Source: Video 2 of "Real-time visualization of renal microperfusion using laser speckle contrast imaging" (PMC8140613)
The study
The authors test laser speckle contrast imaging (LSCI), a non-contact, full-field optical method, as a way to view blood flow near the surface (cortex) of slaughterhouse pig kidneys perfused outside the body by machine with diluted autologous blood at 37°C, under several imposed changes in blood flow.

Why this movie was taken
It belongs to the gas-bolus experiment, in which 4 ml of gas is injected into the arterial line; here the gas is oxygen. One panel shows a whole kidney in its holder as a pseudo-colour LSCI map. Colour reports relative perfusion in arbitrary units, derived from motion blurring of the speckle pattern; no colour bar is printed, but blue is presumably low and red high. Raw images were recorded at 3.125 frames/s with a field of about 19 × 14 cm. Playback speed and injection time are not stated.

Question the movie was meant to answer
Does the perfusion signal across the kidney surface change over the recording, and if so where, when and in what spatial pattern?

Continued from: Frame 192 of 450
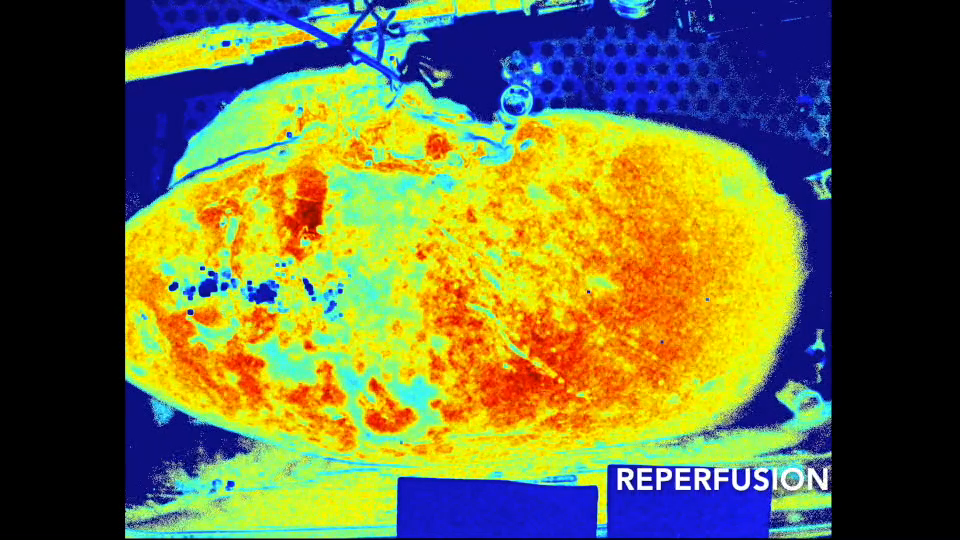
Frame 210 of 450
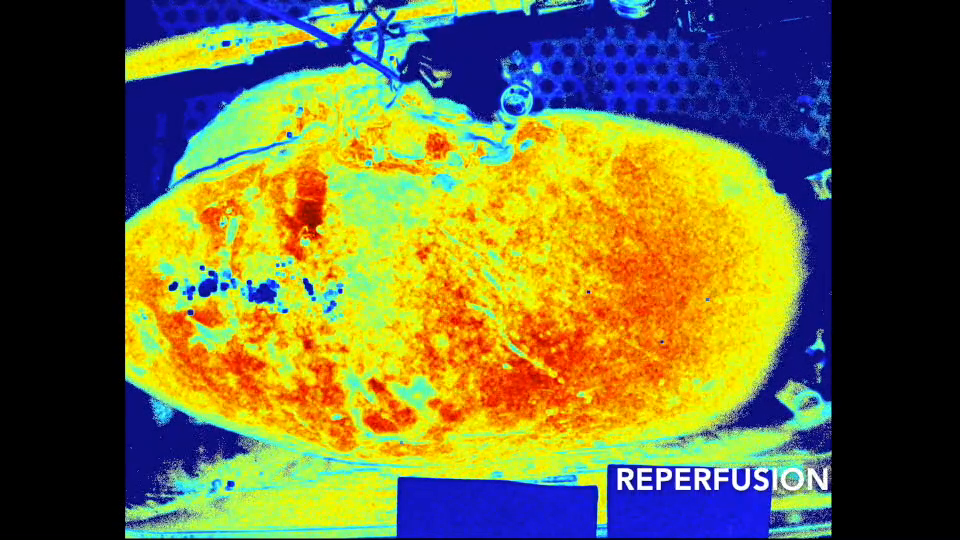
The kidney is in the slow tail of reperfusion: most cortical units are open, and the remaining gain comes from a few late ones. In the larger pole, the last low island fades in place until it almost matches the surrounding cortex. The rest of the pole only fluctuates, so its flow is near a plateau.

In the mid-kidney, the low islands toward the convex border and smaller pole shrink and break up. One nearly vanishes, while those flanking the intense focus persist as narrower remnants. They are probably fed by arteries that still hold gas or are only partly open. Because these islands lose ground at their edges as well as brightening within, some capillary spread from open neighbours remains possible; their earlier persistence did not exclude it.

The hilar part of the mid-kidney gains little and stays below its neighbours. As its recovery levels off while gas-delayed units still fill, its old low supply, or poorer surface visibility, becomes a likelier explanation there than trapped oxygen.

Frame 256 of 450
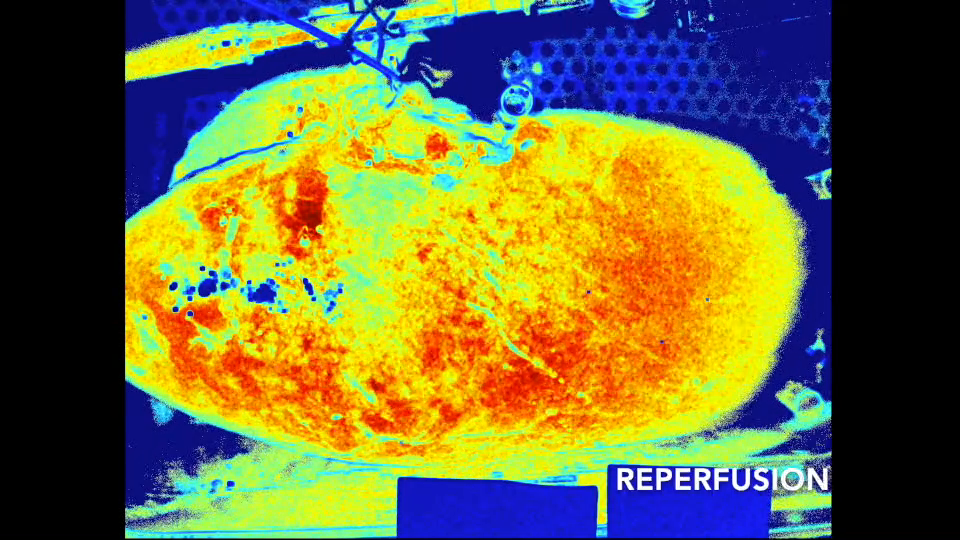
The kidney is close to completing reperfusion, as the last clearly delayed cortical units rejoin the circulation. In the mid-kidney near the convex border, the low islands flanking the intense focus shrink quickly at first, then more slowly, until only thin streaks remain. Their feeding arteries have probably cleared of gas or relaxed. The focus now stands out less, mainly because its neighbours have caught up; flow diverted to it while they were blocked may also be easing, but this is uncertain.

The larger pole only fluctuates around its plateau. That plateau sits slightly above its level before the gas, and the central kidney exceeds its starting level more clearly while the holder hardly changes, so a mild reactive hyperaemia is possible. In another recording of the same kidney, releasing an occluded branch gives a sharper overshoot. A low island at the smaller pole, beside the glare spots, shrinks but persists. Most of it carried high signal before the gas, so it is probably late-refilling cortex rather than only a surface feature.

The hilar part of the mid-kidney stays low while gas-delayed islands a few centimetres away fill. It already reads slightly above its level before the gas, which supports a pre-existing low supply or poor surface visibility there, and suggests that most of the oxygen block was reversible.

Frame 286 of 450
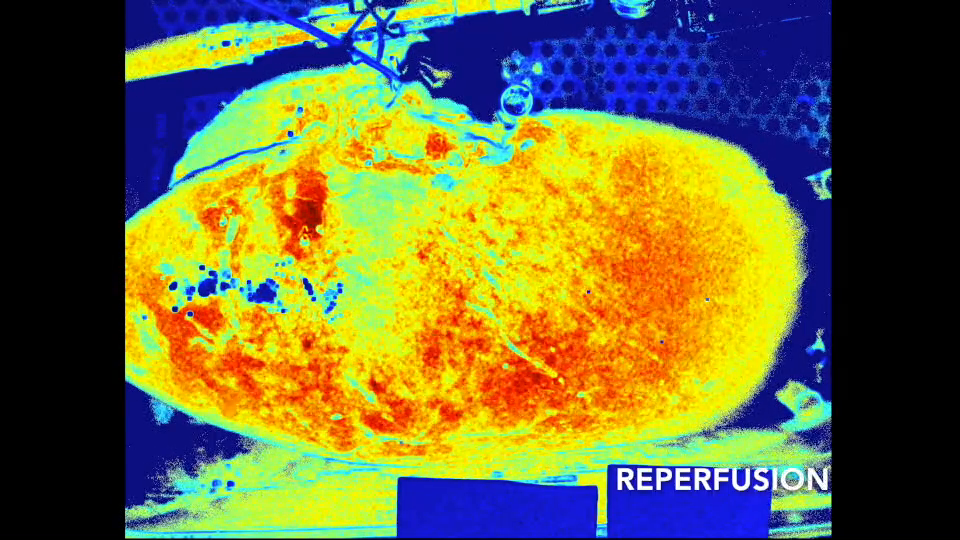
The kidney has nearly reached a new steady state: pump inflow and arteriolar resistance appear to be coming back into balance. The larger pole rises and falls slightly without a trend. The high-flow patches along the convex border keep their outlines, so the branches that reopened are staying open. One late unit still gains: the low island at the smaller pole, beside the glare spots, narrows further as the intense area around it strengthens. I see neither a second wave of obstruction, as might follow if leftover bubbles moved on and lodged again, nor a further surge above the slightly raised plateau.

The hilar part of the mid-kidney also stays low, with no new foci inside it. Since most gas-delayed cortex has already plateaued, this again favours an older low supply or poor surface visibility, although permanently blocked branches cannot be excluded from surface flow alone.

The thin low streaks near the convex border no longer shrink. I linked them to late-clearing arteries, but some are probably surface marks or glare, since similar streaks were there before the gas. The holder beside the larger pole still varies independently of the cortex.

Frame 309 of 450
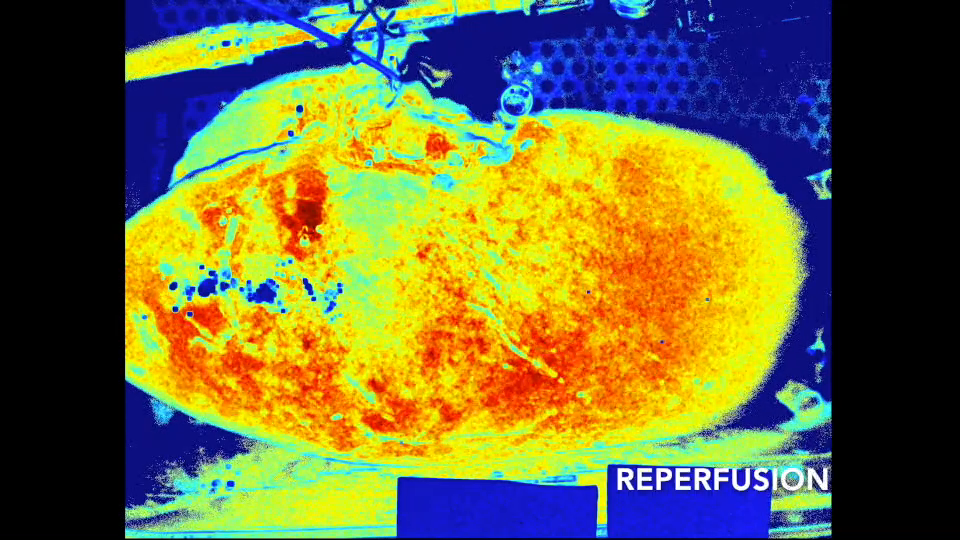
The kidney holds its recovered steady state, and no cortical unit clearly opens or closes. The larger pole varies slightly up and down without a trend, and the patches along the convex border and at the smaller pole keep their places and strength. The hilar part of the mid-kidney stays low without new foci, and the thin streaks near the convex border persist unchanged.

A longer plateau makes delayed re-embolisation or a further hyperaemic rise less likely, although small events below the flicker would be missed. The central kidney still reads slightly above its level before the gas, so some vessels may remain dilated. Pump inflow and arteriolar resistance are probably balanced, but stable surface flow does not show that the deeper cortex and medulla have recovered, nor that filtration has. The holder beneath the larger pole loses signal locally while the adjacent cortex does not follow, so that shift is not renal flow.

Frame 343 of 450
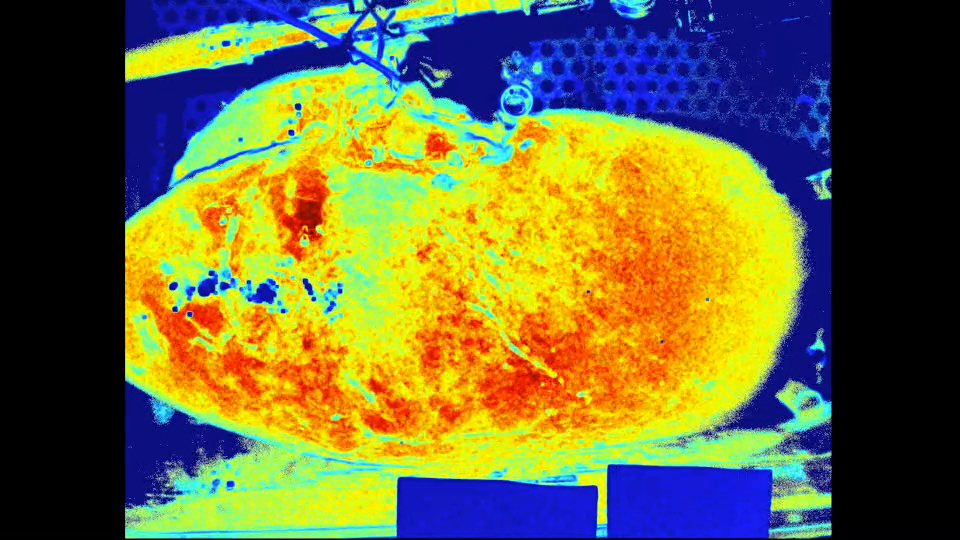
The kidney stays in its recovered steady state, with no cortical unit opening or closing. The larger pole varies only within flicker, and the patches along the convex border and at the smaller pole keep their outlines. The hilar part of the mid-kidney remains low without new foci. The "REPERFUSION" caption fades out with no accompanying change in flow, so its disappearance does not mark a new phase.

The broad layout again resembles the one before the gas: strong flow at the larger pole and convex border, weaker flow across the hilar mid-kidney. This suggests that the branching arteries and their arterioles have returned to roughly their earlier distribution of resistance, as expected if the oxygen left few lasting blocks. Because the map is relative, similar layout does not prove that absolute flow is fully restored, and small embolised units or damage to endothelium and tubules would not necessarily show.

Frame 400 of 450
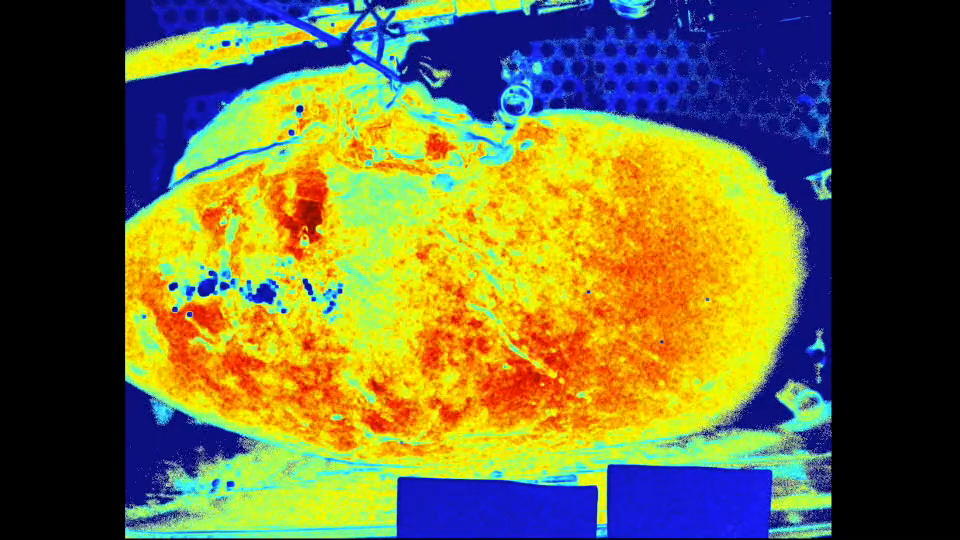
The kidney remains in its recovered steady state, and no cortical unit opens or closes. The larger pole brightens and dims slightly without a trend, while the patches along the convex border and at the smaller pole keep their outlines. The hilar part of the mid-kidney stays low, with no new foci.

The plateau has now lasted nearly as many frames as the refilling did, so the reopened branches are carrying flow stably. Any residual gas is probably too little, or too deep, to disturb the superficial cortex. The steadiness does not show whether arterioles are actively regulating flow, because constant pump output through passive, reopened vessels would look the same. The small fluctuations could be pump pulsatility, slow changes in arteriolar tone or speckle noise. The holder beside the larger pole loses signal locally for a while and then regains it without the cortex following, so this again is not renal flow.

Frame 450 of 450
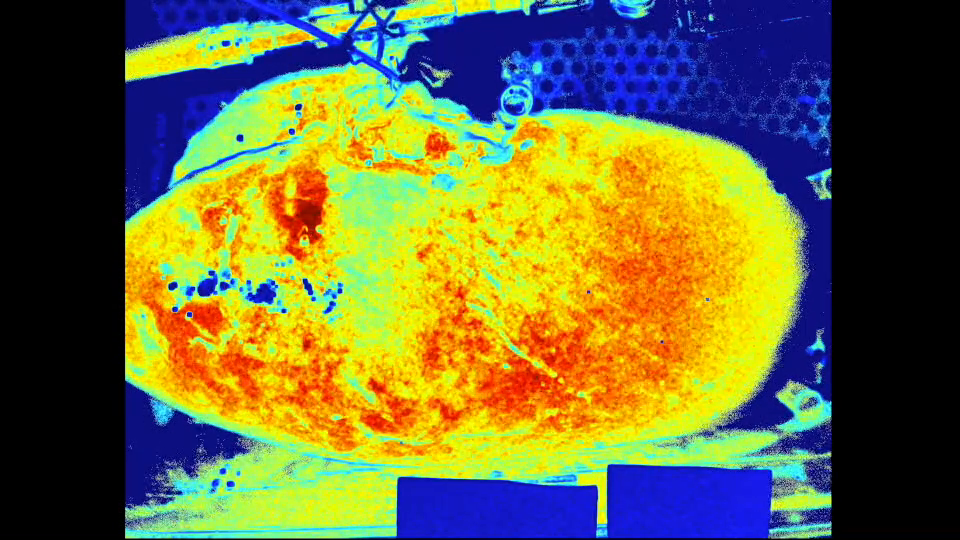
The kidney ends the recording in the same recovered steady state. The larger pole rises and falls only within flicker, the patches along the convex border and at the smaller pole keep their outlines, and the hilar mid-kidney stays low. The central kidney still reads slightly above its level before the gas. No reopened unit closes again, so late re-embolisation at the surface is unlikely.

Over the whole movie, probable gas passed through the tubing beside the hilum, surface flow fell almost everywhere together, then returned as a mosaic, with the larger pole first and the mid-kidney last. A shared upstream block plus gas lodged in many small branches explains both phases. A pump slowing or stopping and then restarting could also produce a shared fall, and the "REPERFUSION" caption does not say whether flow was restored by hand. It would not by itself explain the slow, patchy return: in another recording of the same kidney, releasing an occluded branch refills the whole territory almost at once. Unequal clearing or opening of small arteries therefore remains the best account. Without an air comparison here, oxygen's solubility remains only a probable reason for the reversal.

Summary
The isolated kidney depends on pump inflow and on the resistance of its branching end arteries, and LSCI follows red-cell movement in its outermost cortex. Times are frame numbers, because playback speed is unknown. Cortical flow was steady until about frame 56, high at the larger pole and convex border and low across the hilar mid-kidney. From about frame 52 to 71, low-signal segments, probably gas, appeared in the tubing beside the hilum, and the hilum bulged and gained signal. From about frame 57 flow fell across nearly all the cortex, reaching near-arrest levels around frames 94–112. The first fixed foci refilled from about frame 98, then widened and fused, first mainly in the larger pole. The mid-kidney lagged behind a nearly straight border (frame 151) and filled from foci of its own by about frames 163–256. A last small area at the smaller pole kept filling slightly beyond that. A plateau close to the starting pattern, slightly raised in the central kidney, held to frame 450. Gas probably impeded shared inflow and lodged in many small branches, then moved on or dissolved. A pump interruption could have added to the shared fall but would not by itself explain the patchy return.

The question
Yes. The perfusion signal fell across almost the whole cortex (frames 57–94), began returning as a mosaic at about frame 98, and was largely restored by frame 256. The larger pole recovered first and the mid-kidney last, and frame 450 closely resembles frame 1. Frames 1, 61, 151 and 256 show this sequence best. For whether, where and in what pattern the signal changed, the movie answers clearly. For when, it answers only partly. The file holds 300 distinct images; if each is one raw image at 3.125 per second, the fall took about 8 s and the refill about 34 s, but images may have been dropped or blended. It does not show that oxygen's solubility caused the reversal, or that absolute or deep flow recovered.

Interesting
1. Cortex refilled in fixed units, mostly 2–7 mm across when they first appeared, beside still-silent cortex. Releasing an occluded branch in another recording of the same kidney refilled its territory almost at once, so patchiness is not simply how this kidney refills. These units may be arcuate or interlobular artery territories with little collateral supply. I am confident of the pattern, moderately of the cause. Mapping refill times onto micro-CT vascular casts would test it.

2. A whole mid-kidney territory lagged behind a nearly straight border that lies within a few millimetres of the edge of the occluded territory in that other recording. I am therefore confident that it is a vascular border, less so why one side lagged. Its hilar part was low before and after, but most of the area was well perfused beforehand, so its branch may have trapped more gas or had weaker driving pressure. Repeated boluses with the kidney repositioned, plus selective dye injection into that branch, would separate buoyancy, anatomy and surface visibility.

3. Flow returned with only a mild, lasting overshoot, clearest in the central kidney, whereas releasing the branch occlusion gave a sharper one that faded. Gradual reopening may have spread out any reactive hyperaemia, vessels may already have been dilated, or pump flow may have been limiting. I am unsure, because the signal is relative. Recording arterial pressure and total flow, with timed clamping and a vasodilator, would distinguish these.

